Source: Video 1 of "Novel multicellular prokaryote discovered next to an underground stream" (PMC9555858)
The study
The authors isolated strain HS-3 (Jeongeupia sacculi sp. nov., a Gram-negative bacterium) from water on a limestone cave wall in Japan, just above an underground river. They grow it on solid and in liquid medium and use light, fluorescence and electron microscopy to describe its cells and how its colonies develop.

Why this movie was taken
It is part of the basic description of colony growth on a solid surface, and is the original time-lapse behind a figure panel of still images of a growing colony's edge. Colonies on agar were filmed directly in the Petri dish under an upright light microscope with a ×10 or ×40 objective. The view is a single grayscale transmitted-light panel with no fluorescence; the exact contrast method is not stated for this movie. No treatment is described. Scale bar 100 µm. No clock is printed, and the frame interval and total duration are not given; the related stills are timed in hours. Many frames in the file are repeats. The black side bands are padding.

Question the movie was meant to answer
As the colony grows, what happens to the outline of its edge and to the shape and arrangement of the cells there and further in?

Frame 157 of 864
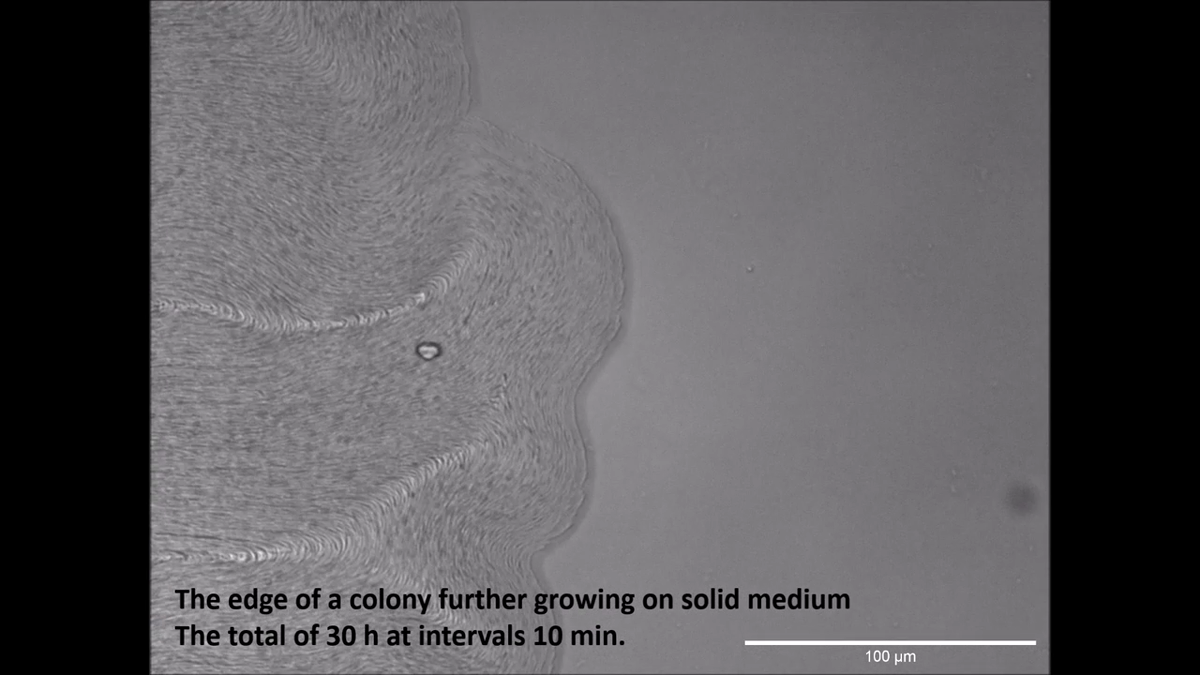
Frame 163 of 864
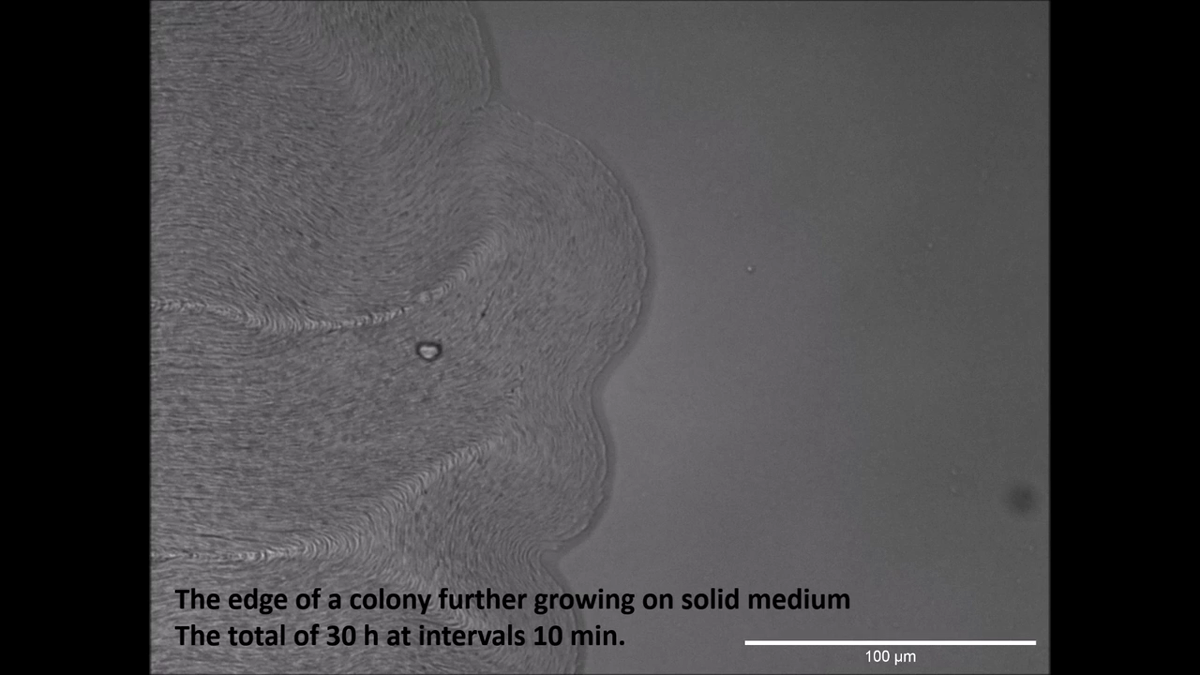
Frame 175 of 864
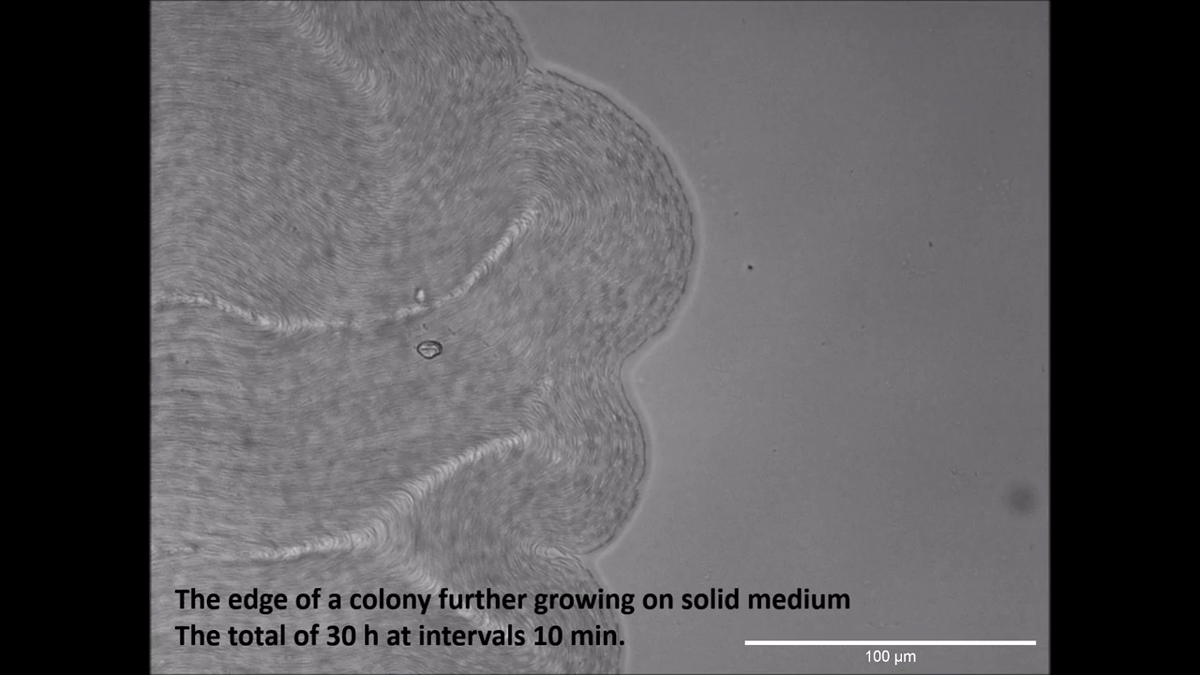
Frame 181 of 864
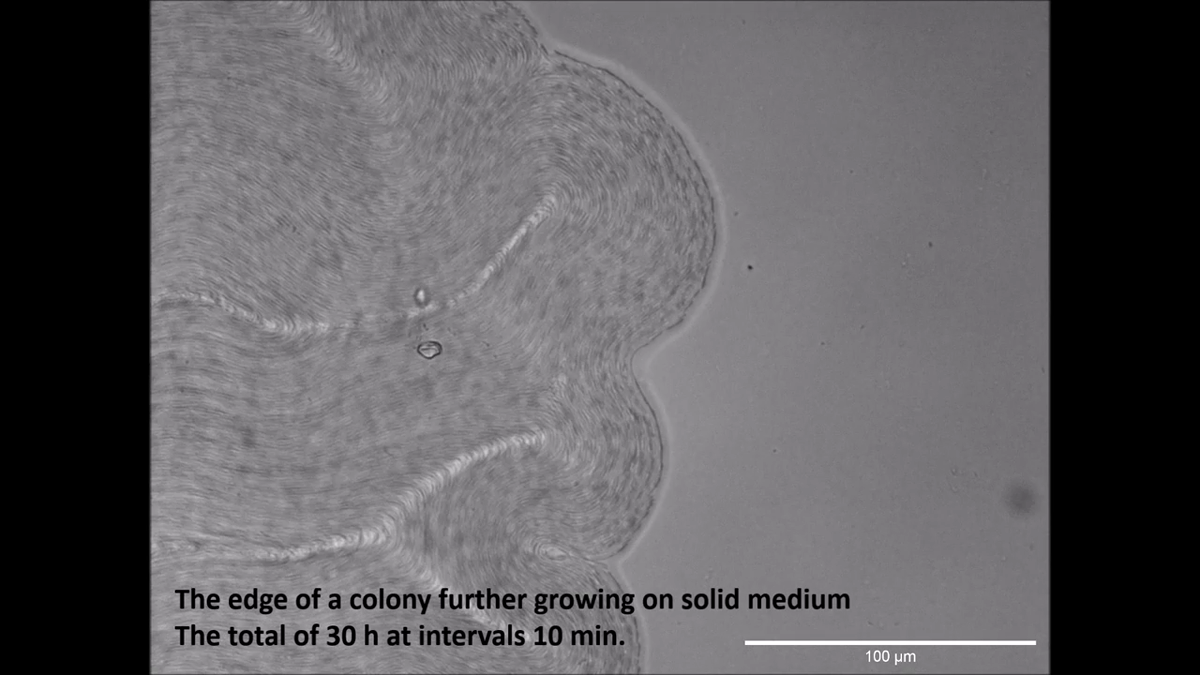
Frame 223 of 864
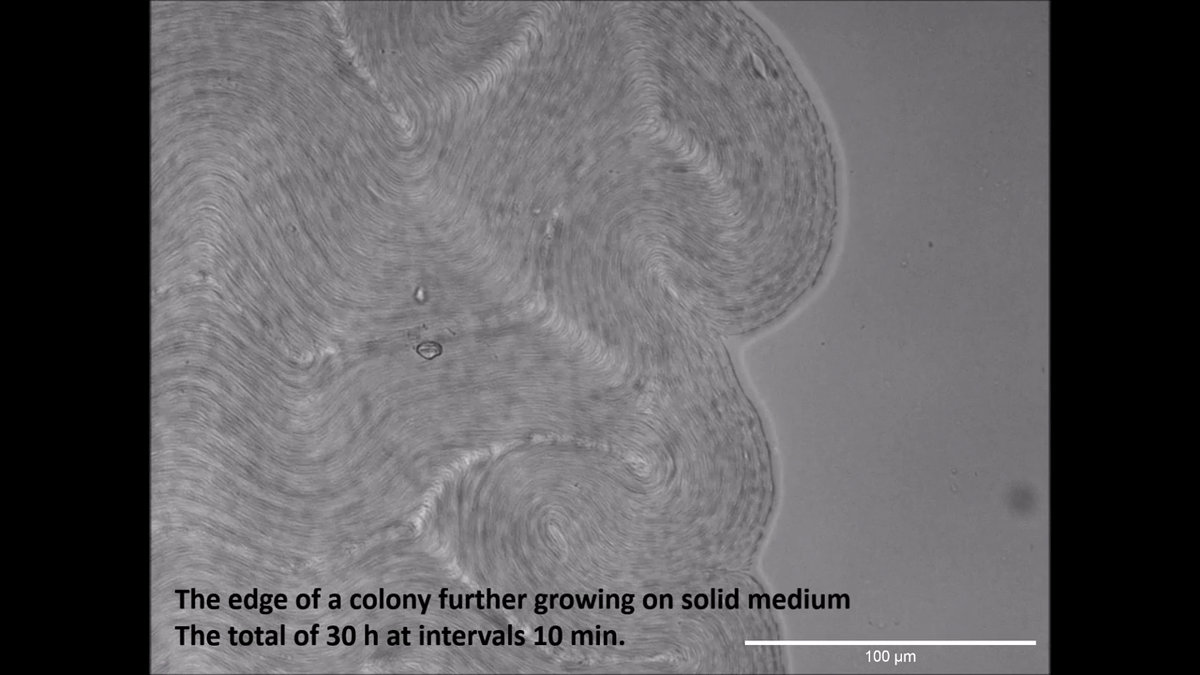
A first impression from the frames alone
Many neighbouring, front-pointing rows buckle together into one long wave. Frames show: rows that were almost straight at frames 163-175 gain a shared undulation by frames 197-223 that deepens into a V by 246-295, with dozens of neighbouring rows in phase. The wave concentrates into kinks where the upper ridge has broken up. Inference: this looks like a collective in-plane instability of an aligned, growing sheet held at its ends, not independent kinking of single cells. A characteristic wavelength would report the balance of strand stiffness, growth and agar drag.

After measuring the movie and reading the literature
Growing rows of cave bacteria buckle together
In one filmed colony of a filamentous cave bacterium, neighbouring rows of cells behind the edge grew longer than the forward room they gained and folded side by side into one shared wave, which the source paper already describes as buckling of the inner cells.

Some tests could not be run or went against the idea, so these come first. No movie varies agar, growth rate or elongation; no force was measured; only one wave in one colony was seen. Sideways motion was stronger in the wave than nearer the lobes in 12 of 22 intervals for the lower rows and 0 of 22 for the upper rows.

The wave itself is real. Behind the front, rows pointing toward the colony edge fold side by side over about three hours. In the lower rows the swing in direction rises from about 10° (frame 149) to 17° (173), 31° (197) and 44° (227), then changes slowly. Neighbouring strips begin poorly matched (correlation 0.21 at 161) and end nearly identical (0.94 at 251), so this is shared folding. An agar particle stays within 4 px, which rules out drift. Focus jumps at 161-175, but the growth continues afterwards.

The first description needs two changes. Rows were not quite straight at 163-175: the upper domain was tilted by more than 20° and the lower rows were slightly bent, so an inherited bend is enlarged. And only about one wave, 75-90 µm long, fits the field; no characteristic wavelength can be given.

I followed rows with the measured motion. In 40 of 40 grouped rows the contour gained more length than the row gained forward extent, and the ratio of contour to chord rose in 31 of 40 rows early and 38 of 40 later. Forward stretching of the zone fell from 2.7% per 10 min to zero by 227 while rows still lengthened by 2.1%. The extra length goes into the fold. This fits growth-driven buckling, but only partly: over 179-227 lower-zone area growth (0.11) is about half of row lengthening (0.21), and over 227-275 it is nearly nil (0.01 against 0.09). Late lengthening thus reflects stretch and narrowing, or cells leaving the plane. For the lower rows growth-driven buckling remains the best reading (about 60%); for the upper rows flow from the lobes is at least as likely. 'Held at its ends' and a stiffness-drag balance are untested.

The finding is not new. The source paper says of this movie that internal filamentous cells buckle into vortex domains, and Figure 3F shows this field at 8 h; Figures 2, 4 and the supplements add no wave measurement. Growth-and-friction buckling and kink bands are known in chaining B. subtilis, and growth bends E. coli sheets. The other two movies cannot test it. What is added is numbers from one wave.

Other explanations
1. Shear or flow imposed by unequal lobes: about 20% as main driver for the lower rows, about 50% for the upper rows. For: upper sideways motion is larger nearer the lobes in 22 of 22 intervals; lower in 10 of 22. Against, lower rows: in 12 of 22 the wave exceeds the front motion, and mean sideways motion falls to about -0.3 px per image near x=548 at 179-203 against 3.1 in the wave. Kinematics alone cannot separate the cause of stress.
2. An inherited bend that is enlarged: the tilt at 149-173 is there. It very probably seeds the wave; compatible with either driver.
3. Stretch and narrowing of rows in the plane, or cells moving to another layer: part of the lengthening, mainly after 227. Layers are not resolved here.
4. Independent kinking of single cells: excluded for this scale by strip correlations up to 0.94.
5. Drift, focus or repeated frames: under 3%; agar particle fixed, growth continues after the refocus.
6. Generic bend instability of an extensile nematic: nearly the same process in other language (PMC6180060); not separable here.

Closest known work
Nearest: PMC9555858 (the source; opened) already says the internal filaments buckle in this movie. Left as new: only numbers from one wave (amplitude course, row correlation, excess length against forward room).
PMC6533293 (opened by passages): chaining B. subtilis; growth and agar friction give localized buckling, edge instabilities, kink bands and large folding with +1/2 defects; critical length set by elasticity against friction. Same mechanism; differs in species and in starting from a single chain.
PMC6180060 (opened by passages): E. coli monolayers; growth stress gives bend distortions and domains of set size. Short rods rather than filament rows.
PMC4403855 (opened by passages): B. subtilis aligned bundles fold into loops at the edge, not an interior wave.
PMC13506060 (opened by passages): single chains in a liquid crystal buckle by growth; contour to end-to-end ratio measured as here.
PMC8963879 (search result only): velocity profile sets orientation in inward growth.

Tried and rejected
Large-box orientation statistics mixed ridges with rows; replaced by narrow bands. A wide particle template failed; redone tighter.
Measurements against my reading: upper rows fail the locality test in 22 of 22 intervals and lower rows in 10 of 22; lower zone area is flat (+0.01) over 227-275 while rows lengthen by 0.09; across-row strain is about -1% per 10 min throughout; arc/chord did not rise by more than 0.02 in 9 of 40 rows over 179-227 and 2 of 40 over 227-275; rows y0=390 and 400 hardly fold (1.14 to 1.13, 1.14 to 1.16). Early strip correlations include strongly negative pairs (-0.90 at 161). Row y0=370 (43% longer contour, 8% forward) is the largest case, so medians are used now.
Six of 48 traces were dropped for being short or turning back; one row in a check curled at a ridge. Angle minima near -90° late come from a neighbouring kink and are not in the fit. Before 149 the edge or empty agar lies in the window.

